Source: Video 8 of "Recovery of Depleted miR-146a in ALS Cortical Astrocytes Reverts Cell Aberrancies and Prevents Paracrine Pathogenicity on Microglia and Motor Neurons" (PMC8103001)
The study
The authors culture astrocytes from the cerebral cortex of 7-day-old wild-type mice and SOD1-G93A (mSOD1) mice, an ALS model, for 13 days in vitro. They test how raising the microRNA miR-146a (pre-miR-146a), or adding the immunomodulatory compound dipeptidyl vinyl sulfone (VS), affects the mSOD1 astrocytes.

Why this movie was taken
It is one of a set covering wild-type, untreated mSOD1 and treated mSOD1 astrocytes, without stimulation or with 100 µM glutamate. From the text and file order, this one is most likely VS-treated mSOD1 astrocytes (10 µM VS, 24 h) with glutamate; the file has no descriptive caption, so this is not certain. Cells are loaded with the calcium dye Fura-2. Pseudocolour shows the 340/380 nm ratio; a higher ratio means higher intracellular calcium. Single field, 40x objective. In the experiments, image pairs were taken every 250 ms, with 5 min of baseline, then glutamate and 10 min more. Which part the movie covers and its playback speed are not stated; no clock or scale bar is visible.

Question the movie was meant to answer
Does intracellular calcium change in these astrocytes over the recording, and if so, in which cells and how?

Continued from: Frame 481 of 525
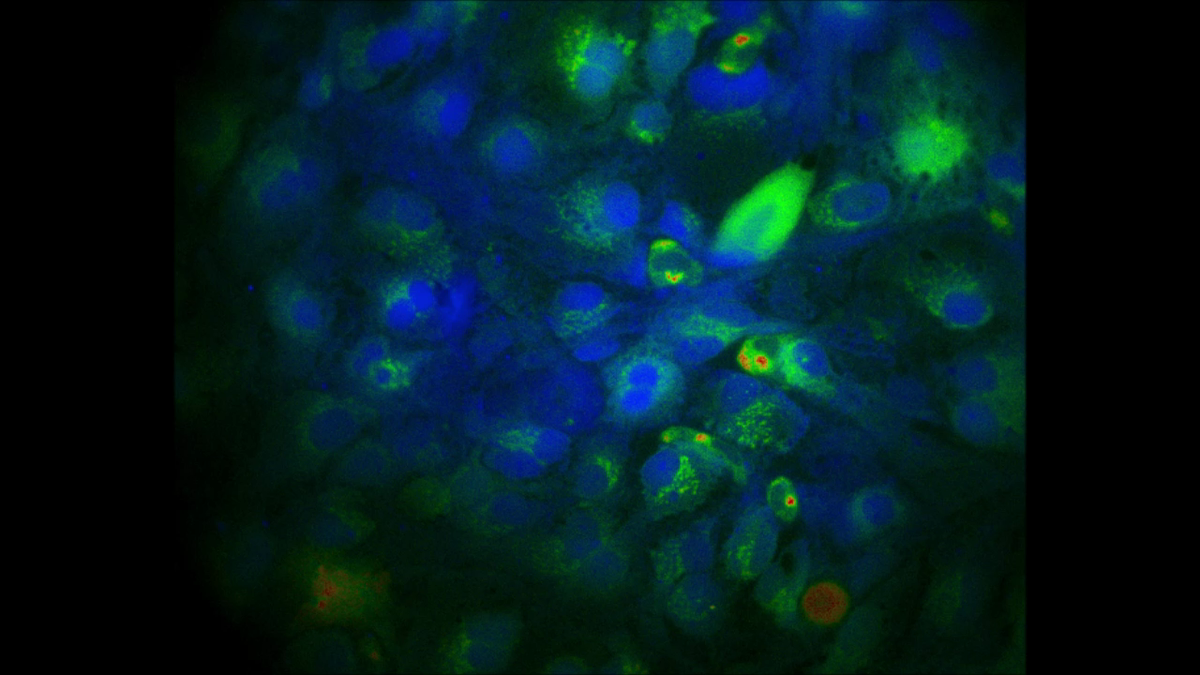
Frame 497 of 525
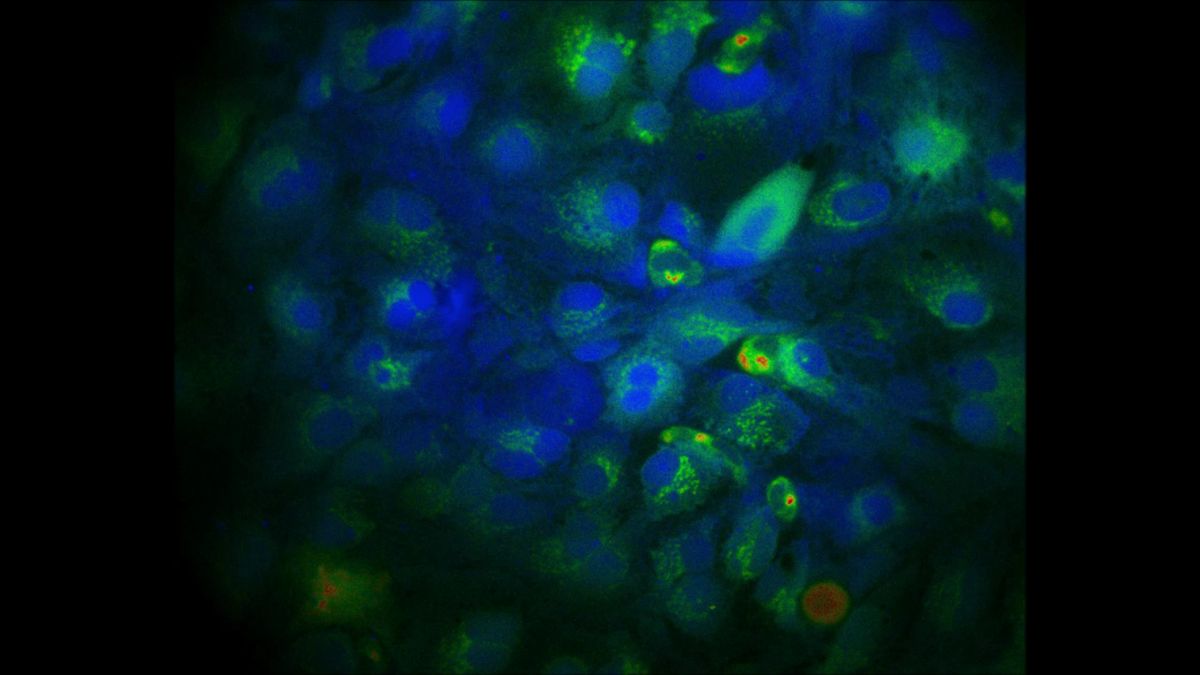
Both main oscillators are now clearing calcium together, so pumping exceeds release and entry in each. The spindle-shaped cell loses most of what remained of its record peak: its Fura-2 ratio falls throughout the cytoplasm and only a mild bias toward the outer end and flank remains. Its nucleus falls too and stands out more clearly as lower. The fall reaching the whole cell suggests that its release or entry has largely shut off, leaving SERCA and plasma-membrane pumps to dominate, although the cytoplasm is still somewhat raised. The low patch at the opposite end changes far less during this large fall, further favouring an overlapping neighbour's nucleus.

The upper-right astrocyte ends another short spike, its nucleus separating again from the raised crescent beside it, which fits a repeating release cycle. The two-nucleus cell at the top edge eases over its nuclei, and the granular cell between the main oscillators is back at rest. The small cell just below the two-nucleus cell instead rises further in its cytoplasm, so the signal is fading in one cell while it builds in its neighbour; coupling or a released messenger could link them, but one such event is weak evidence. There is still no sheet-wide glutamate response.

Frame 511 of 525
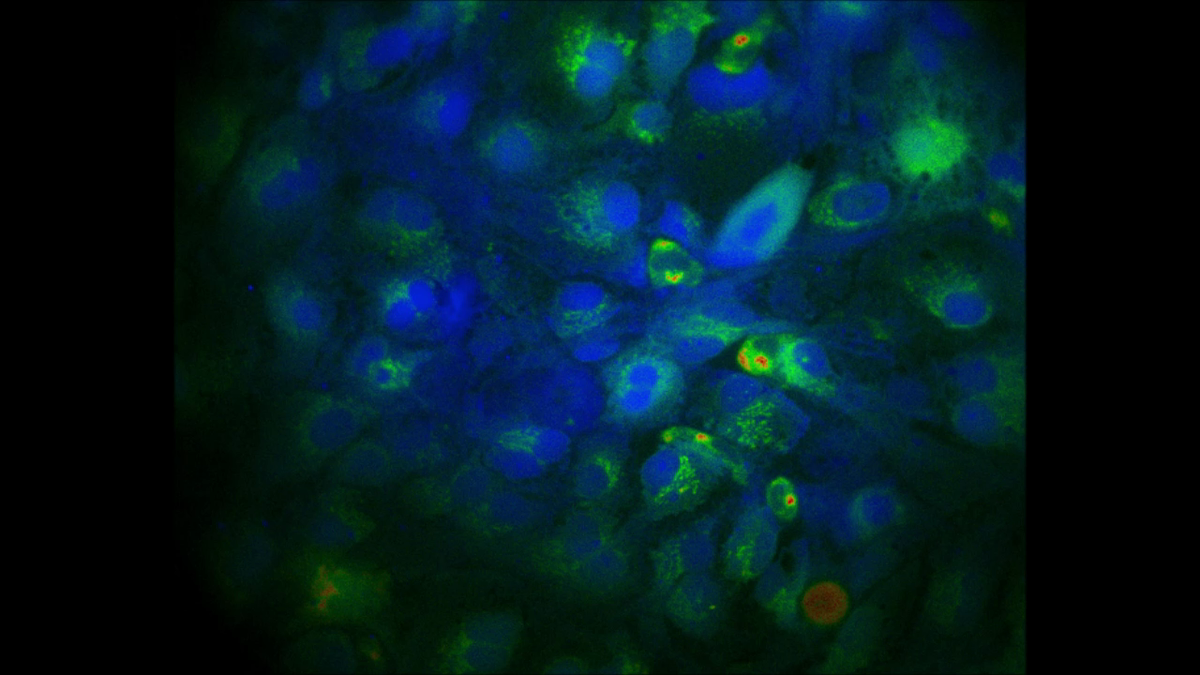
The upper-right astrocyte fires another strong, cell-wide calcium rise while the spindle-shaped cell goes on recovering, so their shared decline did not last. In the upper-right cell the Fura-2 ratio climbs through the perinuclear cytoplasm and broad lamella, and its nuclear region rises so far that it almost merges with the crescent beside it. This return after only a short recovery fits IP3 receptors reopening on an ER that SERCA keeps refilling, with renewed entry possible.

The spindle-shaped cell falls further across its whole cytoplasm and its nucleus now stands out sharply as low, with only a faint bias left toward the outer end. Its pumps are therefore still gaining, with no sign of a new release, and it is nearing the modestly raised cytoplasm seen at the start.

The small cell below the two-nucleus cell at the top edge continues its climb to its highest ratio of the recording, in cytoplasm that had stayed low until frame 481. The two-nucleus cell itself goes on easing. The dim lower-left cell is descending from its third peak. The granular cell between the main oscillators stays quiet. New responders late in the recording, each on its own schedule, again favour cell-specific timing over one collective glutamate response.

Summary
Astrocytes hold cytosolic calcium low by pumping it into the ER and out of the cell; IP3-triggered release and membrane entry raise it. Here about ten cells or cell regions change, each on its own schedule. The spindle-shaped cell peaks at 31, rises modestly at 151 and strongly at 241, then fires from a raised baseline (286, 346, 421), reaches its maximum at 451 and nears its start by 511. The upper-right astrocyte rises at 121 to a plateau, then spikes from 226 to the end. The binucleate cell near the top has two slow rises, peaking near 166 and 361–376. A cell cut off by the top edge fires near 76, 241 and 376, and a dim lower-left cell peaks at 121, 301 and 481. The granular cell beside the spindle cell rises modestly near 211–226, 316 and 451. Dim cells at the top left and lower half, and late on a small cell below the two-nucleus cell, also respond. Repeated recovery shows that these cells can still clear calcium, although SOD1-G93A spinal astrocytes have less SERCA2 and more store-operated entry (PMC6829245). The mechanisms were not tested here.

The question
Yes, calcium changes, in a minority of cells and mostly out of step. Frames 1, 241, 451 and 511 show the spindle-shaped cell; 1, 121, 361 and 376 the upper-right astrocyte; 1, 166, 271 and 361 the binucleate cell; and 121, 211, 301 and 481 the lower-left cell. Two loose clusters (near 121, and 346–376) are the nearest thing to a shared response; most cells, including many in the centre, stay flat throughout. Which cells change and how is answered fairly clearly, why only partly. Glutamate addition is not marked. Another pair of movies in this set shows one field nearly still in one file and active in the other, so glutamate may be present throughout this file; that is a guess. mGluR5 activation gives plateaus or oscillations in cultured cortical astrocytes (PMC10886878), so mixed timing does not exclude an evoked response. Each picture is held for 15 frames with no clock, so fast events and wave speeds are lost. One field cannot show an effect of the mutation or VS.

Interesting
1. The cells keep different periods. The lower-left cell's three peaks are 180 frames apart, the top-edge cell's 165 and 135, and the upper-right astrocyte spikes every 30–45 frames after 226. I am confident of the slow periods, but less of the fast one, which is only two or three pictures and could be aliased. Faster recording with mGluR5, IP3-receptor or store-operated-entry blockers, and calcium-free medium, would test what sets each pace.

2. The spindle-shaped cell's rises repeatedly favour its tapered outer end, and its nucleus sometimes follows a picture later. A local release or entry site could explain this. I am moderately confident of the bias, but cell thickness and overlap could contribute. Confocal imaging with separate cytosolic and nuclear calcium sensors, plus local uncaging of IP3, would help.

3. A compact, high-ratio cell below the centre shifts steadily beside a stationary granular neighbour through the movie, keeping its bright spot. It could be a motile microglial cell with dye-filled lysosomes. I am confident of the movement, not the identity. Iba1 and GFAP staining afterwards, with a lysosomal dye, would identify it.

